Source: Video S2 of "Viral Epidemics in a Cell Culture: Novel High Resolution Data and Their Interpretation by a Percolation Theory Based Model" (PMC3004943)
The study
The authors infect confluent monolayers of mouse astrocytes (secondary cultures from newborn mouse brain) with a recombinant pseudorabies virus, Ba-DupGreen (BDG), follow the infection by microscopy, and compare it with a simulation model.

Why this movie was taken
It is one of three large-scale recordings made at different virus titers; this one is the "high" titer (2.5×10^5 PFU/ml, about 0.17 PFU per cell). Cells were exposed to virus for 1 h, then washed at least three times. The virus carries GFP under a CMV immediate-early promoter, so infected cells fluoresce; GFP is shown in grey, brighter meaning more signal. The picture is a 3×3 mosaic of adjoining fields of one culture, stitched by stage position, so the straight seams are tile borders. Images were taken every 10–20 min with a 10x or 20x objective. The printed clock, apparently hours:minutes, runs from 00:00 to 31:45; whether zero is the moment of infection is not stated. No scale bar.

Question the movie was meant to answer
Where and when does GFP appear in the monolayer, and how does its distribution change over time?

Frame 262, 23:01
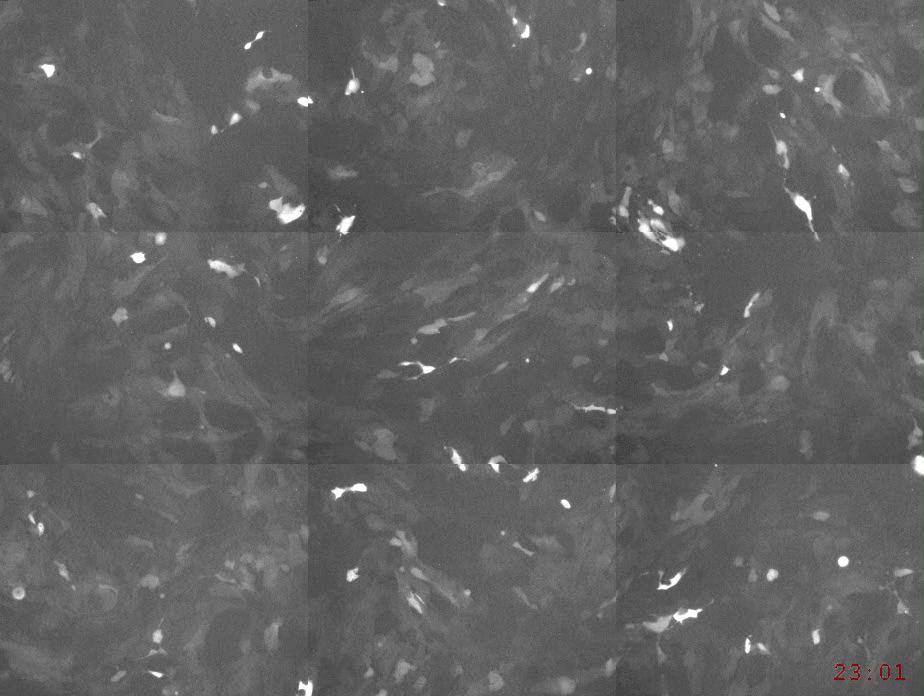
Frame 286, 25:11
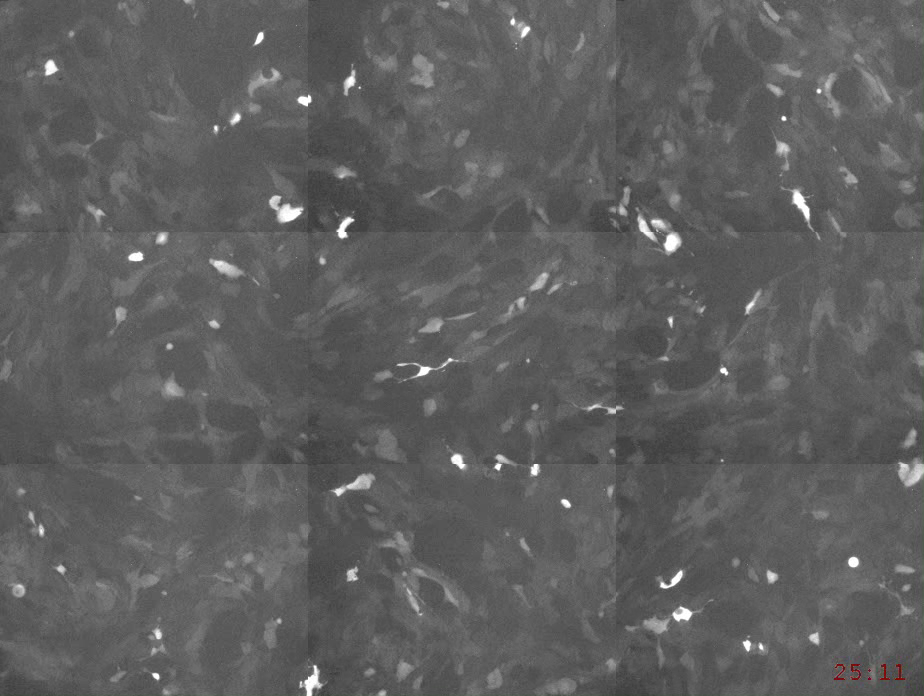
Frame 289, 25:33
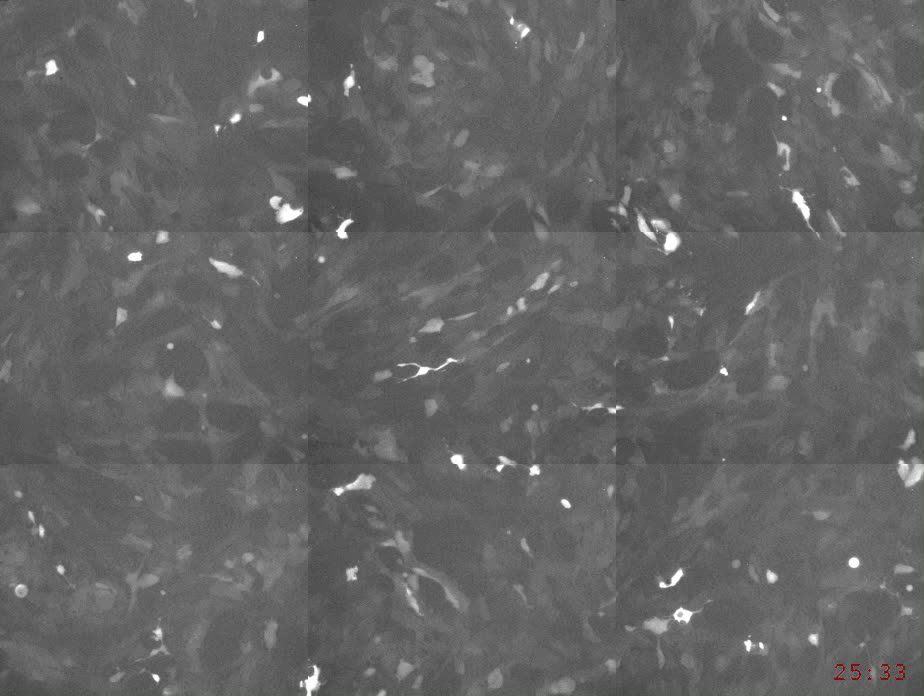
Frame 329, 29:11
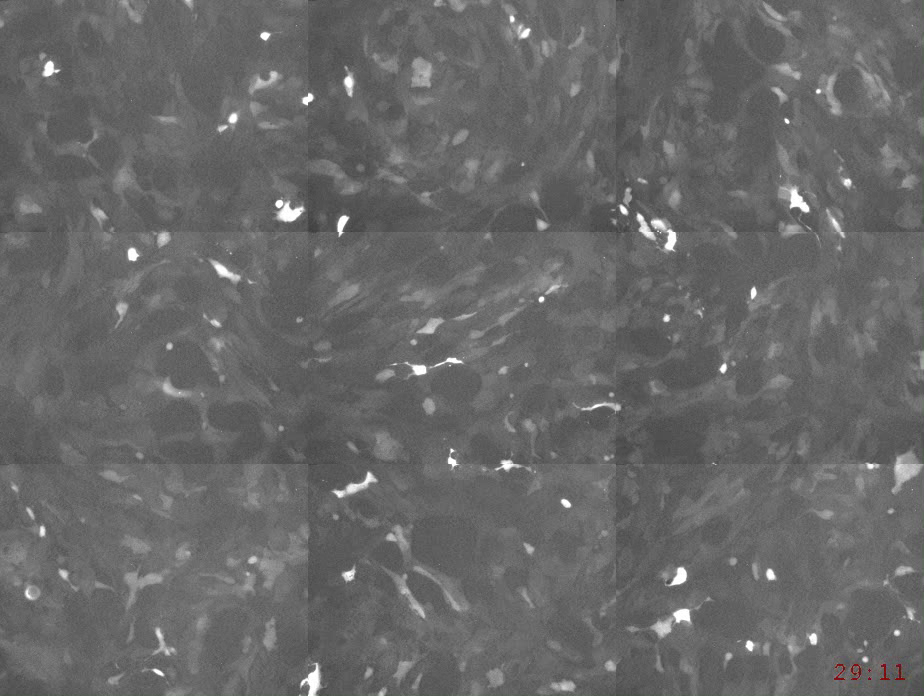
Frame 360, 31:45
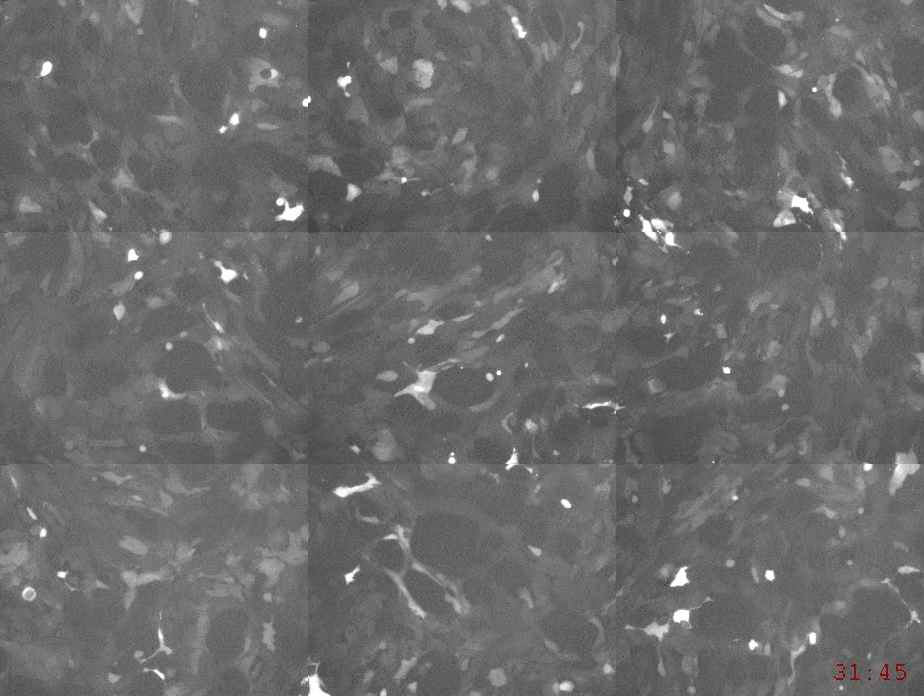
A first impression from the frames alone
A branched infected cell abruptly expands and joins a neighbour. Seen: the cell stays compact, intense and process-bearing until about 29:55, then becomes a broad paler star. By 31:01 it is continuous with the small oval cell below, and a thin GFP band follows the dark oval's rim. The notes find local total GFP roughly conserved, within saturation limits. Inference: late cell-cell fusion or membrane pore opening. Relaxation alone does not easily explain the altered neighbour. Alpha-herpesvirus glycoproteins can fuse membranes, but I know of no basis for assuming this in these astrocytes.

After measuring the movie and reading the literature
Bright infected cell dims as neighbour area fills
At two places in one movie of virus-infected mouse astrocytes, a brightly glowing cell lost about half its brightness between two pictures 22 minutes apart while a dim or dark area beside it filled with glow, which looks like two cells merging but could be one cell spreading out.

Tests that would decide this cannot be run on the movie: it has no membrane, nuclear or second-dye label, and the bright cells are clipped. A scan for abrupt paling and spreading also came out against an excess: 9 forward hits against 13 in reversed time over three movies. It missed the reported event, so it is not a valid count, but it shows that abrupt shape changes are common.

What is seen is clear. A compact, very bright branched astrocyte changes between 30:17 and 30:39, with a second step by 31:01. The body falls from 143 to 77 to 42 grey levels above background, while a faint triangular area under it rises from 14 to 116 and then reads 85. A process on the right also dims by more than half. The first reader named the wrong partner: the small oval cell gains no lasting signal in its far half, and the rim band was there before. Conservation of GFP cannot be judged because of clipping.

Several measurements count against simple filling of a neighbour. By the second step the bright shape spreads beyond its earlier outline, donor and recipient regions do not equalise, and the process partly recovers. A neighbour rounds up in the same interval.

A cleaner event lies elsewhere in the movie, frames 164 to 168. The donor falls from 101 to 55 and a second body, at background for 12 acquisitions, rises to 46 in the same step; the local total changes by 5%, with 37 donor pixels clipped before. The two stay similar for about five acquisitions and then drift apart. Six more look-alikes in this movie and several at the highest titre were seen by eye only; in two the total fell by 20-24%. None was clear at low titre.

So in 2 of 2 measured events, both picked by eye, merging of cytoplasm is the better explanation: 55% for the reported event, 65% for the earlier one. Sudden respreading of a contracted cell is the main rival. That two cells were involved is inferred, and a viral cause is untested.

The source paper does not describe cell merging in the text read or in Figs 2, 7, 8 and S3; Figs 3, S1 and S4 stayed unopened. The nearest paper opened shows pore formation and fusion in PRV-infected neurons. Bartha formed no syncytia on pig kidney cells. What would be new is the astrocyte, and a partner without detectable GFP.

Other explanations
(1) A contracted cell springs back and spreads: about 40% for A, 30% for B. For: in A the bright shape goes beyond the earlier outline, the dark ovals enlarge and a neighbour rounds up at the same time; the reversed-time scan shows abrupt shape changes are common. Against: in A the first step fills a faint shape already there and a largely stationary process dims; in B a separate second body appears while 85% of the donor footprint stays lit. 
(2) Membrane leak (<5% for A and B): the apparent total does not fall. It is more open for two look-alikes whose total fell to 0.76 and 0.80 (frames 116->120 and 136->140). 
(3) New GFP expression in the neighbour (<5%): does not explain simultaneous donor loss. 
(4) Gap-junction passage (<3%): GFP is too large, established knowledge. 
(5) Drift, focus, splice or display artefact (<2%): shift at most 0.2 px; the change is local and persists. 
(6) Fusion with the small oval cell, as first read (<10%): its far half shows no lasting rise.

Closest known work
PMC2763221 (opened, passages read) is nearest: PRV-infected rat sympathetic neurons form small then large pores and later syncytia, absent with a glycoprotein B-null virus; a GFP-expressing Bartha strain shows this with delay. Same: virus, Bartha lineage, contents passing between adjacent cells. Differs: neurons, injected dyes and electrophysiology. What would be left as new: the cell type (mouse astrocytes), a one-step GFP redistribution seen in a movie, and, in event B, a partner with no detectable GFP. 
PMC7693725 (opened, passages read): the Bartha variant formed no syncytia on porcine kidney monolayers; carries gB and gH changes. This counts against expecting fusion. 
PMC9070112 (opened, passages read): review of virus-driven fusion in brain; no PRV-astrocyte case in the passages seen. 
PMC4431828 (not opened, abstract opening only): VZV-infected non-neuronal cells pass proteins, with diffuse GFP filling, to axons. 
Nine searches returned no report of PRV fusing astrocytes.

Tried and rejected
Artefacts tested: repeated frames, drift, splice, saturation. Oval-cell partner and new rim band rejected. GFP conservation in A: not testable because of clipping. First scan for large rises: 25 objects in the main movie; 8 sites viewed: A, B, three look-alikes (268->272, 276->280, 316->320) and three that are not. Window totals for five look-alikes: main 268->272 +10%, 316->320 -2%, S3 +1%, +2%, -2%; partly saturated and including neighbours, so weak. Stricter scan: no output at first, then 9 forward v 13 reversed hits, event A missed. Its forward hits give three more S2 look-alikes (116->120, 136->140, 152->156; total ratios 0.76, 0.80, 0.96). S1 hits include a moving cell, cells rounding up and vanishing, and a brightness jump at one acquisition. Not run, no calls left: drift check of event B's donor after frame 196; fixed-region measurement of the look-alikes.

